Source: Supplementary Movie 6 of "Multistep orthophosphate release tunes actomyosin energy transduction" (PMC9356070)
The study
The authors combine molecular modelling, single-molecule fluorescence, kinetic modelling and high-speed atomic force microscopy (hs-AFM) to ask how phosphate release from myosin relates to the power-stroke, the swing of its lever arm.

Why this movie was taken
It belongs to the hs-AFM recordings of purified rabbit skeletal muscle heavy meromyosin (HMM, two-headed myosin fragment) with ADP and para-aminoblebbistatin, a compound used to prolong the pre-power-stroke state; no ATP or phosphate is added. The two heads of one HMM bind two roughly parallel actin filaments on a lipid bilayer. Top: (a) hs-AFM height image, brighter is higher; (b) the same view as a surface plot with equal-height contour lines; (c) the same with green lines marking the lever arm and the actin filament, between which the angle is measured. + is presumably the barbed end of actin. Below: static atomic models of F-actin and myosin-ADP-blebbistatin (BS), with the angle θ. The clock is in seconds; similar recordings used 0.15 s per frame, but this movie's interval is not confirmed. The scale bar is probably 30 nm, as in the paper's figure.

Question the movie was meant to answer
What angle does the lever arm make with actin under these conditions, and does it stay constant over time?

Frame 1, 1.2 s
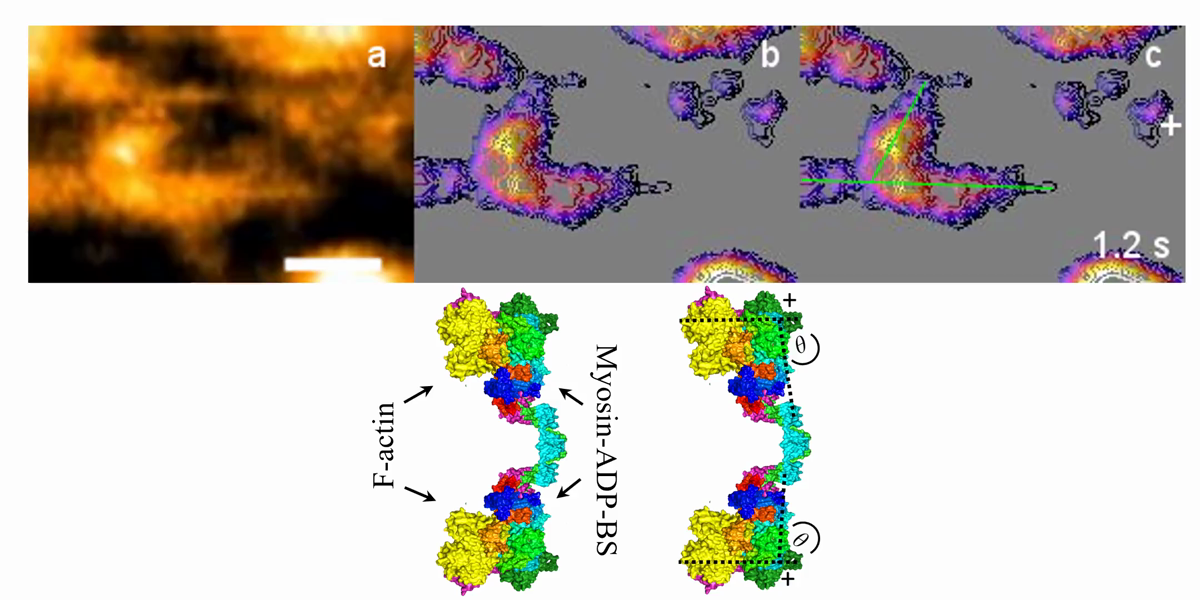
This is a minimal piece of the muscle motor: one two-headed HMM whose heads bind two roughly parallel actin filaments on a lipid bilayer. Each head has an actin-binding motor domain and a lever arm, and the levers meet at the HMM junction. In the normal cycle, a motor carrying ADP and phosphate binds actin, and its lever then swings toward the barbed end, a stroke coupled to phosphate release. Here ADP and para-aminoblebbistatin are present without added phosphate. Blebbistatin has been reported to stabilise a start-of-stroke actomyosin state without phosphate (cited in PMC6050972), so the question is whether a head here holds such a lever, and how steadily.

At 1.2 s the HMM appears engaged with the lower actin: a tall mass sits on that filament and rises into the gap, narrowing toward the weaker upper filament. The upper contact, individual domains and bound ligands are not resolved. The authors' lines put the lower lever roughly 65° from actin on the marked + side, where their models also mark the angle. Their ADP-blebbistatin model has a nearly perpendicular lever, whereas a lean toward the barbed end is the post-stroke direction: in the companion recording with ADP alone, the drawn levers average about 56° and range from 44 to 71°. The starting lean is therefore closer to the ADP-only levers than to the model, although bridging two filaments and tip broadening could both bias it. One frame gives only a starting orientation.

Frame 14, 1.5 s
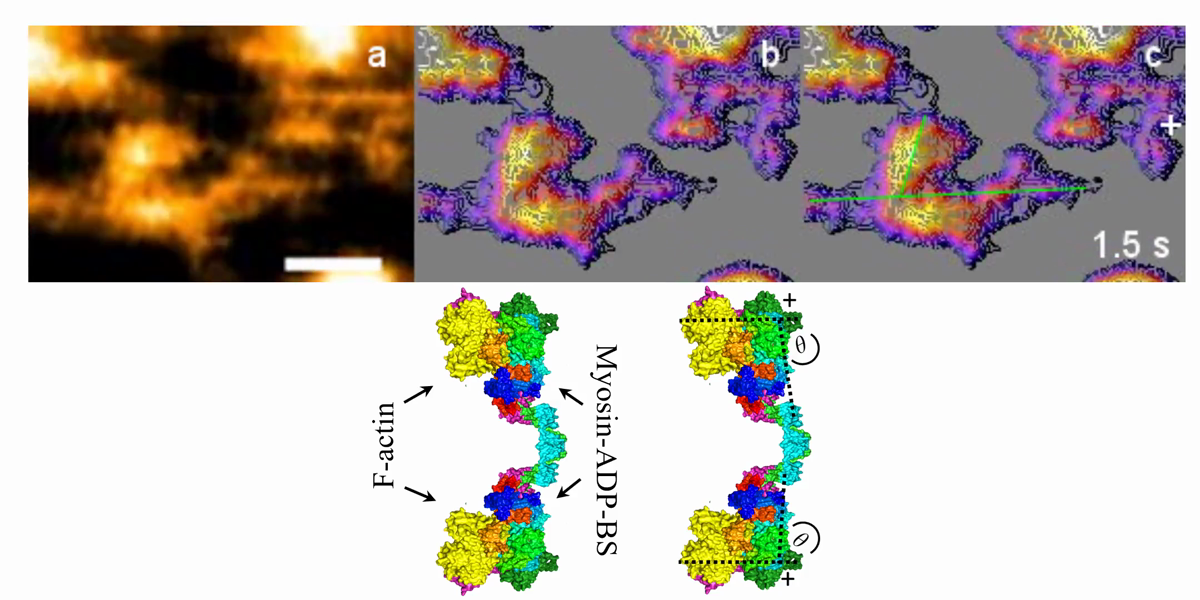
The HMM appears to stay engaged with the lower actin while its lever leans toward the + side and comes back. The authors' lines put the lever at about 65° to actin on the + side at 1.2 s, near 45-50° at 1.3 s, then about 70° at 1.4 and 1.5 s. Part of the lean is in the molecule itself: the tallest spot moves about 5 nm toward the + side at 1.3 s and 3 nm back at 1.4 s, slightly more than the 2-3 nm by which the surrounding structures shift. That is within reach of a lever swing. The rest comes from where the lever's base is drawn, because its drawn top barely moves.

The authors' supplement names 1.2-1.4 s of this movie as a clear change between pre- and post-stroke orientations. A brief swing to the post-stroke side and back is therefore a serious reading. Thermal bending of a compliant lever or junction, or uncertainty in placing a line through a broad profile, would look much the same when the lean lasts a single frame.

Remaining on actin is plausible because no ATP was added to drive rapid release. By 1.5 s the molecule shows two tall regions, one over the lower filament and one in the gap, perhaps the motor domain and the lever or head junction. Contact with the upper filament remains unresolved, so bridging cannot be confirmed here.

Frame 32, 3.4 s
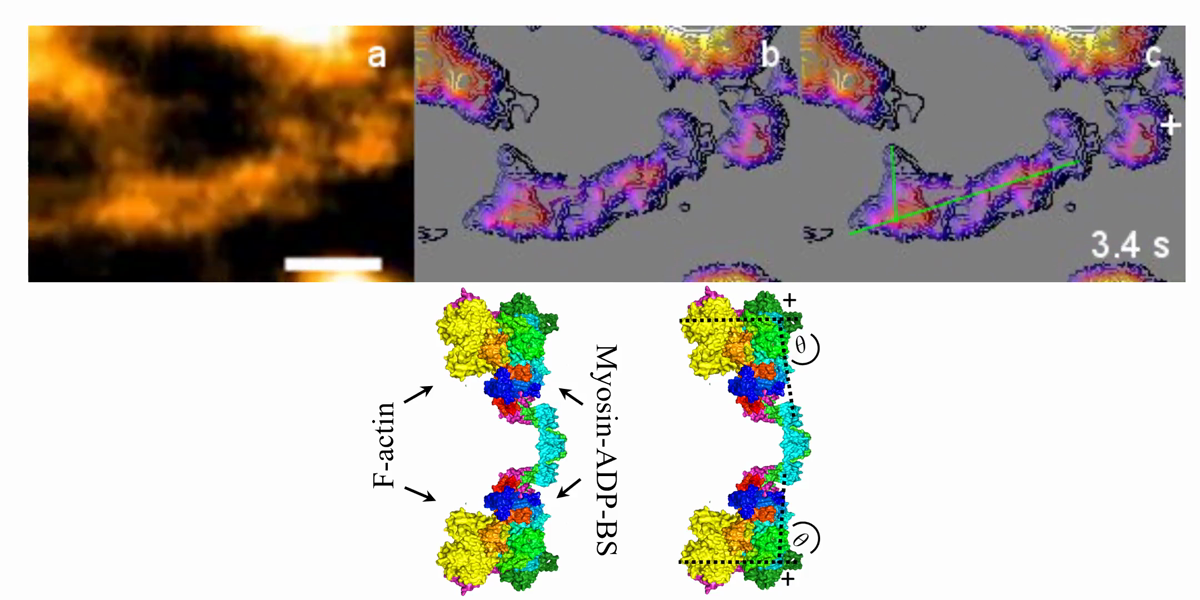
The HMM probably keeps hold of the lower actin, but its lever wanders more widely. By the authors' lines, the lever stays near 70° on the + side at 1.6 s. After a jump in the clock it is at about 93° at 3.2 s, 60° at 3.3 s and 76° at 3.4 s. The drop from 3.2 to 3.3 s is about 33° toward the barbed end, the size and direction of a swing from the pre-stroke to the post-stroke side, and half of it is undone one frame later. Reversible switching between the two orientations and thermal bending both fit. The line's top moves about 9 nm and its base about 6 nm the opposite way, so placement of the line contributes too. Actin itself has tilted by 10-15°, so the filament is probably only loosely held on the bilayer, and only the angle relative to actin is informative.

The HMM also looks like a bridge for the first time: at 3.3 s a stalk joins the lower mass to the upper structure. By 3.4 s only a low spur is left. The lever or head junction may have lowered or become too mobile to trace, and partial detachment or displacement by the tip is also possible. That makes the last angle less certain. Between 1.6 and 3.2 s, continuous attachment is inferred.

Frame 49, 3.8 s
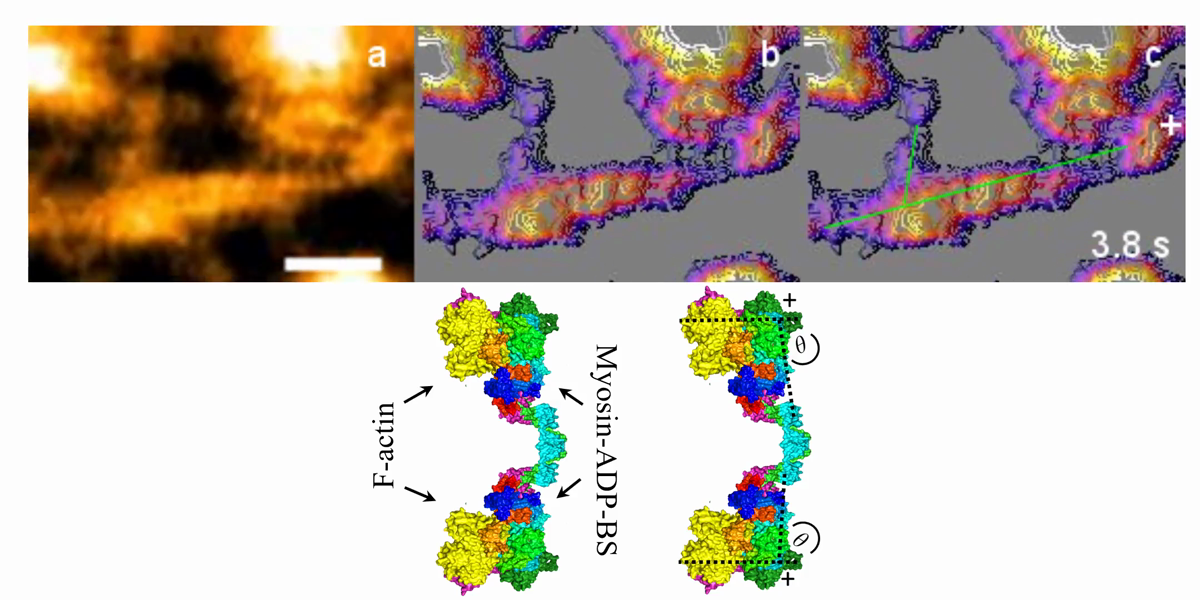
The HMM lever flickers between steeper and more leaning orientations without settling in either, while the bridge breaks and re-forms. By the authors' lines, the lever goes from about 76° to actin on the + side at 3.4 s to roughly 64°, 80°, 58° and then 66° at 3.8 s, close to its starting angle. Reversals of about 15-20° between neighbouring frames fit thermal bending and tracing error. They could also be brief visits to the post-stroke side, if the stroke is reversible without ATP, and single-frame changes do not separate these.

The spur regrows into a stalk that reaches the upper filament region at 3.6 s, breaks at 3.7 s, and reconnects as a thin neck at 3.8 s. This makes the detachment I raised at 3.4 s less likely: the junction or far head was probably moving in and out of a traceable position. Intermittent attachment of the upper head remains possible. Two-headed binding would restrain the levers, so the average cannot be credited to ADP-blebbistatin alone.

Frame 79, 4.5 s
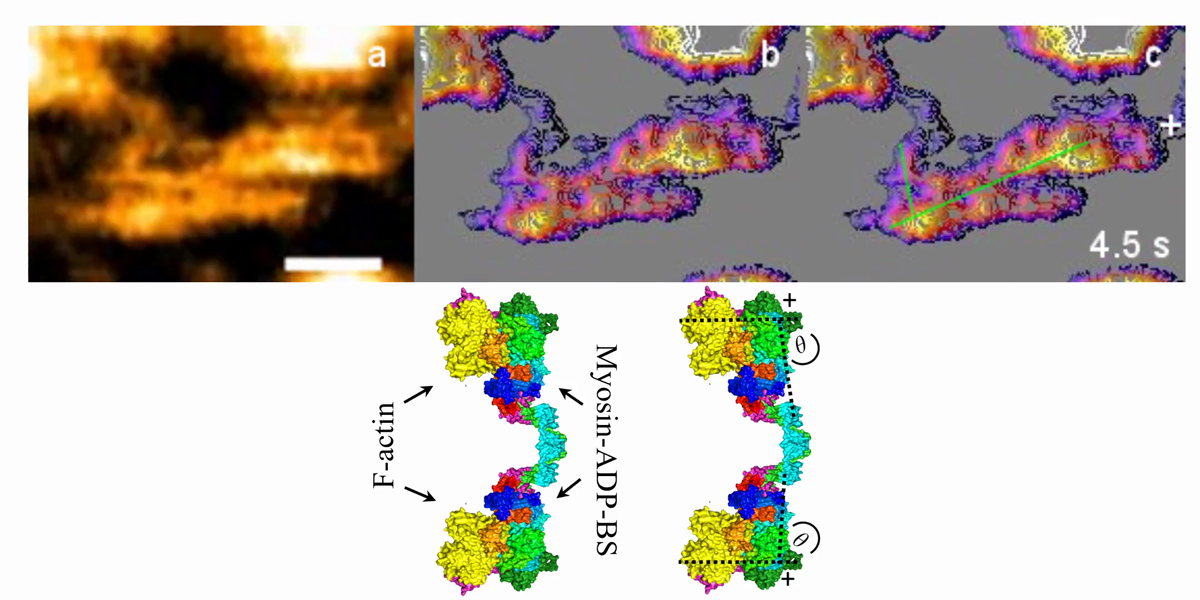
The HMM still holds the lower actin with its lever fairly steep, until it is briefly lost at 4.4 s. By the authors' lines, the angle on the + side goes from about 67° at 3.8 s to 82°, 73°, 73°, about 90° and 71° at 4.3 s. No angle is drawn at 4.4 s, and it is 78° at 4.5 s. The values at 3.9 and 4.2 s match the nearly perpendicular lever of the authors' ADP-blebbistatin model and lie above anything drawn in the ADP-only recording, but each lasts a single frame. The drawn actin axis meanwhile tilts between about 7° and 23°, so the head is probably riding on a loosely held filament while its lever and junction bend thermally.

A thick stalk reaches the upper filament region at 4.0 s, thins at 4.1 s, breaks just above the lower actin at 4.2 s and is joined again at 4.3 s. At 4.4 s it is cut off, leaving a low shoulder on the lower actin, and by 4.5 s it is back as a faint neck. The lever base returns within about 3 nm of where it was, so the head probably stayed bound while its lever or junction was out of reach. Rapid release and rebinding would look similar.

By 4.5 s the actin looks forked toward its + side, perhaps from movement during the scan or a neighbouring filament. Measuring from the lower branch would raise the angle by about 15°, as much as most of the changes.

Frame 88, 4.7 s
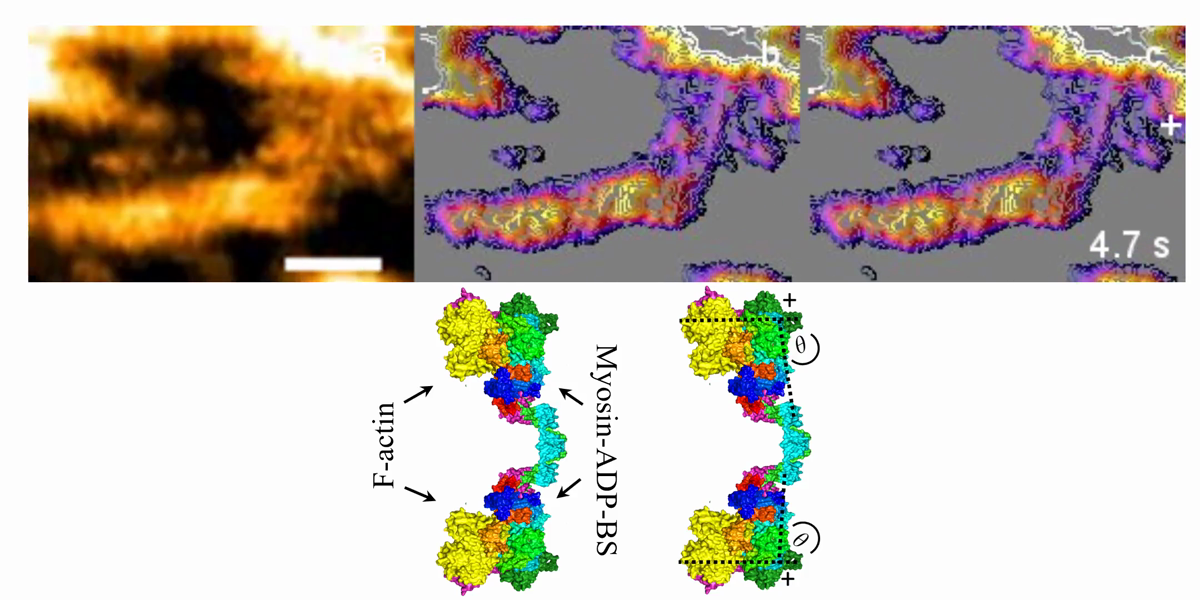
The HMM can no longer be traced as a standing lever at 4.7 s, the second loss after 4.4 s and a more complete one. At 4.6 s it is still there: a compact, tall mass sits on the lower actin with a faint neck toward the upper filament, and the authors' lines give about 73° on the + side, within the earlier range. By 4.7 s that mass has flattened into the filament, only low islands remain in the gap, and the authors draw no angle.

The change occurs within one frame step and shows no swing beforehand, so it looks more like release, tip displacement or lowering of the molecule than a power-stroke. Blebbistatin is not by itself a reason to expect release. Muscle fibre and motility work with ATP is best explained by blebbistatin building up attached pre-stroke heads (PMC6050972). The stalk has also faded and returned before.

The actin has also rearranged: the fork is gone, and a low link now runs from its + side toward the upper structure, perhaps a displaced filament or relocated HMM. The lower filament now lies about 10° off horizontal, so the last drawn axes may have followed the other branch and made the angles too small.

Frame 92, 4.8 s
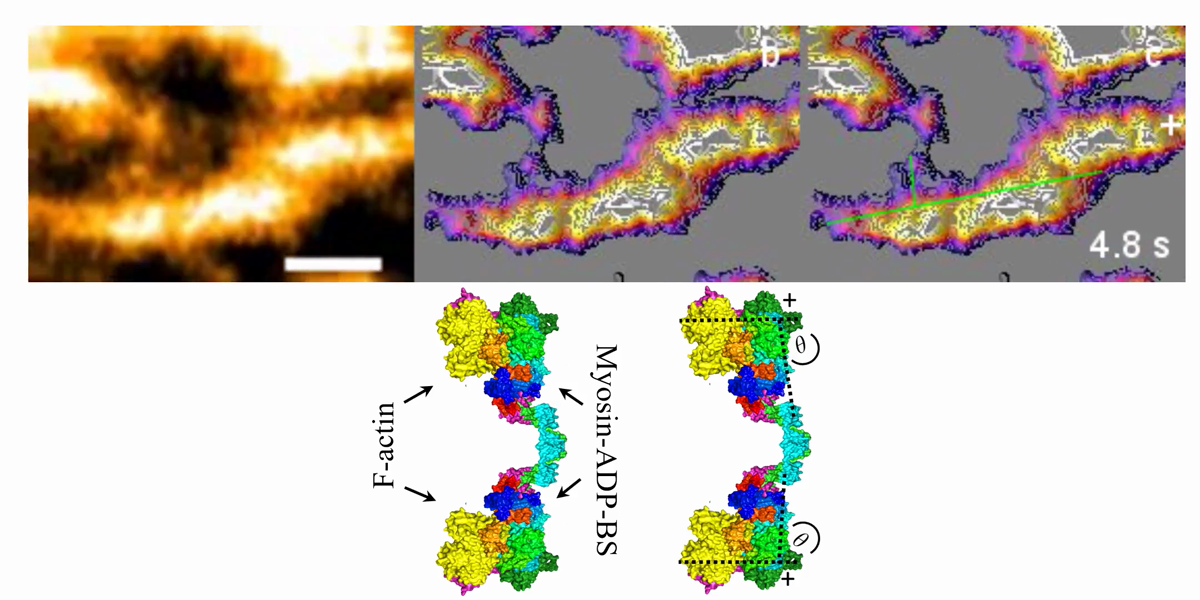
A slender link between the lower actin and the structure above it is back one frame after it was lost, so the 4.7 s gap was probably not full, lasting release of the HMM. The spur from the upper structure now reaches the lower filament, and the authors trace a lever again at about 83° to actin on the + side, within the earlier wobble. A head that stayed bound while its lever or junction moved out of reach would explain this; rapid rebinding or a different contact could too. The link is low and thin, so this angle is weakly constrained and does not identify a pre-stroke state.

The actin is clearer: it now runs continuously toward its + side, bending upward past the lever. The low link I raised as possible relocated HMM at 4.7 s was therefore more likely displaced actin. Its tall lobes lie about one scale bar apart, near actin's known ~36 nm helical repeat, so some may be actin rather than motor domains.

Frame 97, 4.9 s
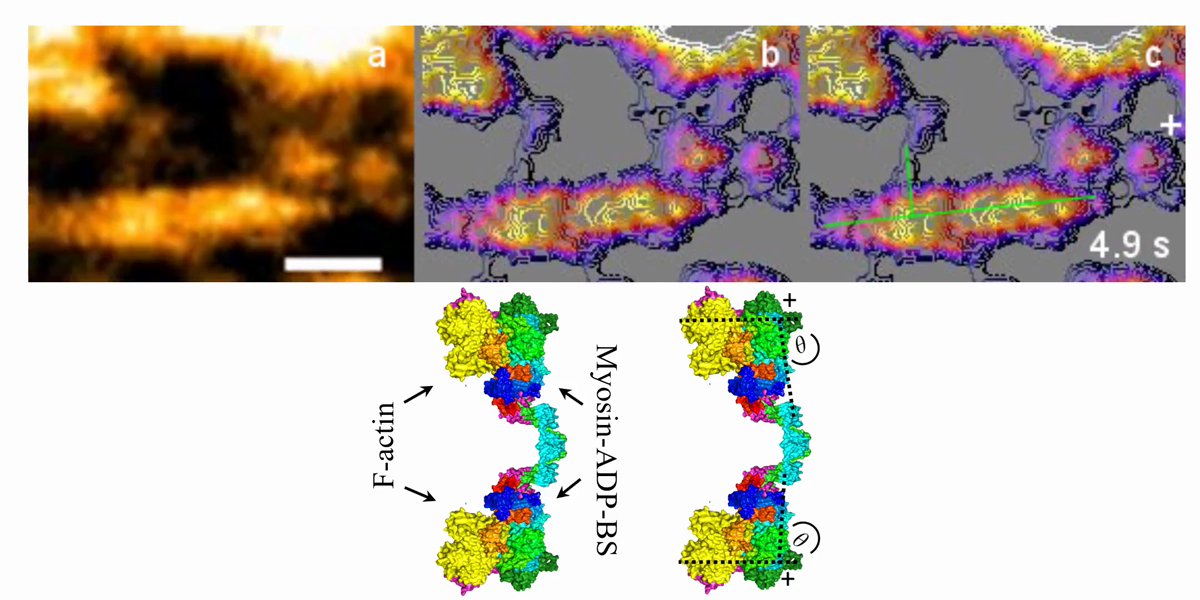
The HMM lever, where it can still be traced, stays near perpendicular to actin while the filament rearranges beside it. The authors' lines give about 88° on the + side, against 83° at 4.8 s. That is within the earlier wobble and no sign of a stroke. The support is weak, because only a very low, thin neck joins the spur from the upper structure to the lower actin. This fits a mobile lever or junction that the tip barely catches, but partial release remains possible.

The larger change is toward the + side. The actin that ran continuously upward now tapers off, leaving two separate, lower globules about 20 nm apart. Loosely held actin probably shifted during the scan or was disrupted by the tip; the globules could also be myosin heads, as their spacing is below actin's ~36 nm repeat. The continuity at 4.8 s is therefore weaker evidence than I suggested that the earlier low link was displaced actin.

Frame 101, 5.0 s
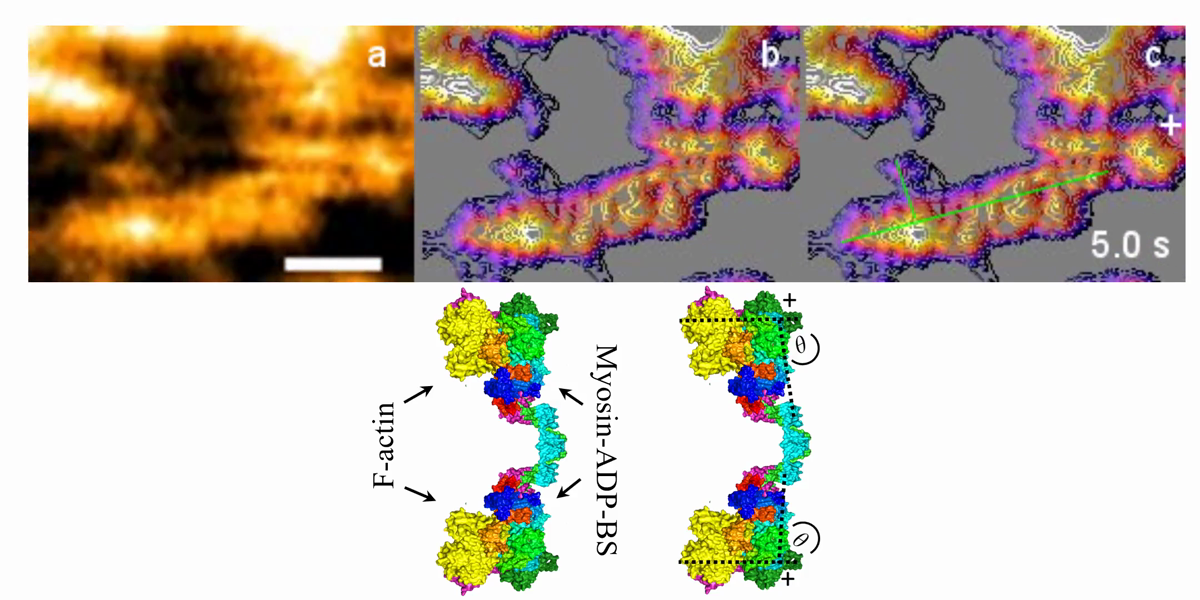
The HMM lever keeps its near-perpendicular relation to actin while the filament underneath it tilts. The authors' lines turn together: actin goes from about 6° to 15° off horizontal and the lever leans back a similar amount, so the angle on the + side is about 92° against 88° at 4.9 s. That is what a bound head carried by loosely held actin would do. With 4.8 s this makes three views in a row at 83-92°, close to the authors' nearly perpendicular ADP-blebbistatin model and above every angle drawn in the companion ADP-only recording (44-71°). A pre-stroke-like lever is therefore plausible here, although all three views rest on thin or short structures.

The bridge itself is broken in this frame. A low stub rises from the lower actin, facing a separate spur from the upper structure. The stub suggests that the lower head remains bound, with its junction or partner head out of reach; its short, broad shape constrains the angle poorly.

Toward the + side, actin is continuous again and merges with the globules and upper structure. Lasting tip disruption at 4.9 s is therefore unlikely; the filament probably moved during scanning, though the globules remain unidentified.

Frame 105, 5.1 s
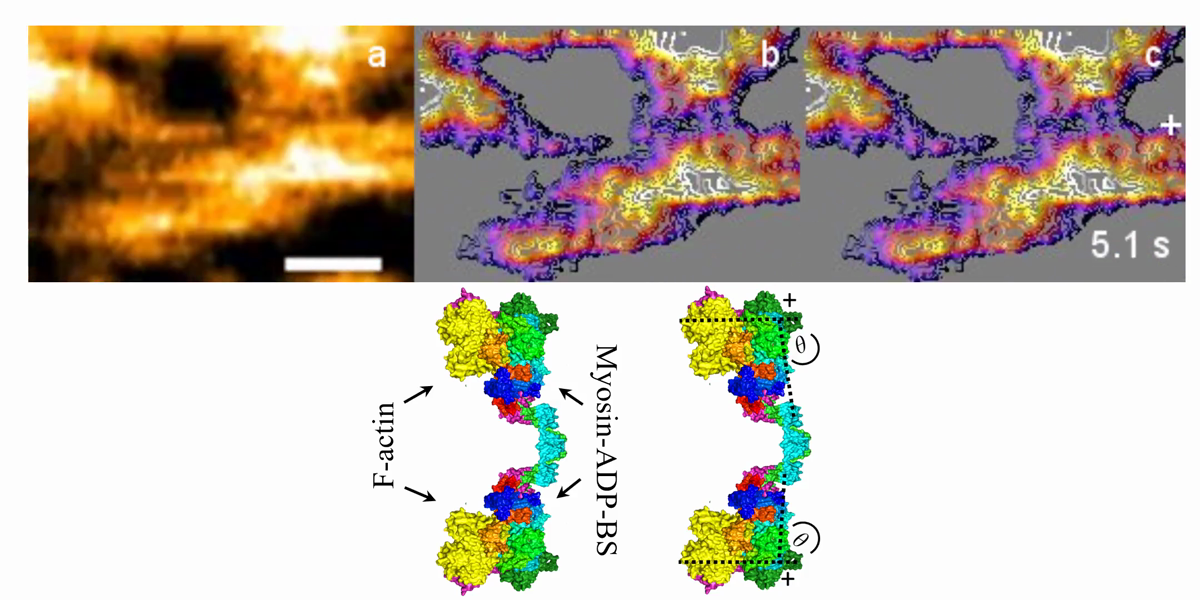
The HMM lever is lost again at 5.1 s, and the authors draw no angle, as at 4.4 and 4.7 s. The stub on the lower actin has shrunk to a low, ragged patch. The spur from the upper structure now slants toward the + side as a long, low strand that stops short of the lower filament. Its tip lies about 25 nm farther toward the + side than before, well beyond the roughly 10 nm reach of a lever swing, so this is not a power-stroke. The lower head may have let go, leaving a mobile tethered part of HMM to be dragged or to diffuse. It could also still be bound with its lever lowered, since tracing recovered after both earlier losses.

The actin has rearranged too: its tallest part now lies well toward the + side, where it broadens. Overlapping filaments or a relocated head could explain that height, and horizontal streaking suggests movement during the scan. The near-perpendicular stretch is therefore interrupted here by loss of the structure, without a visible new orientation.

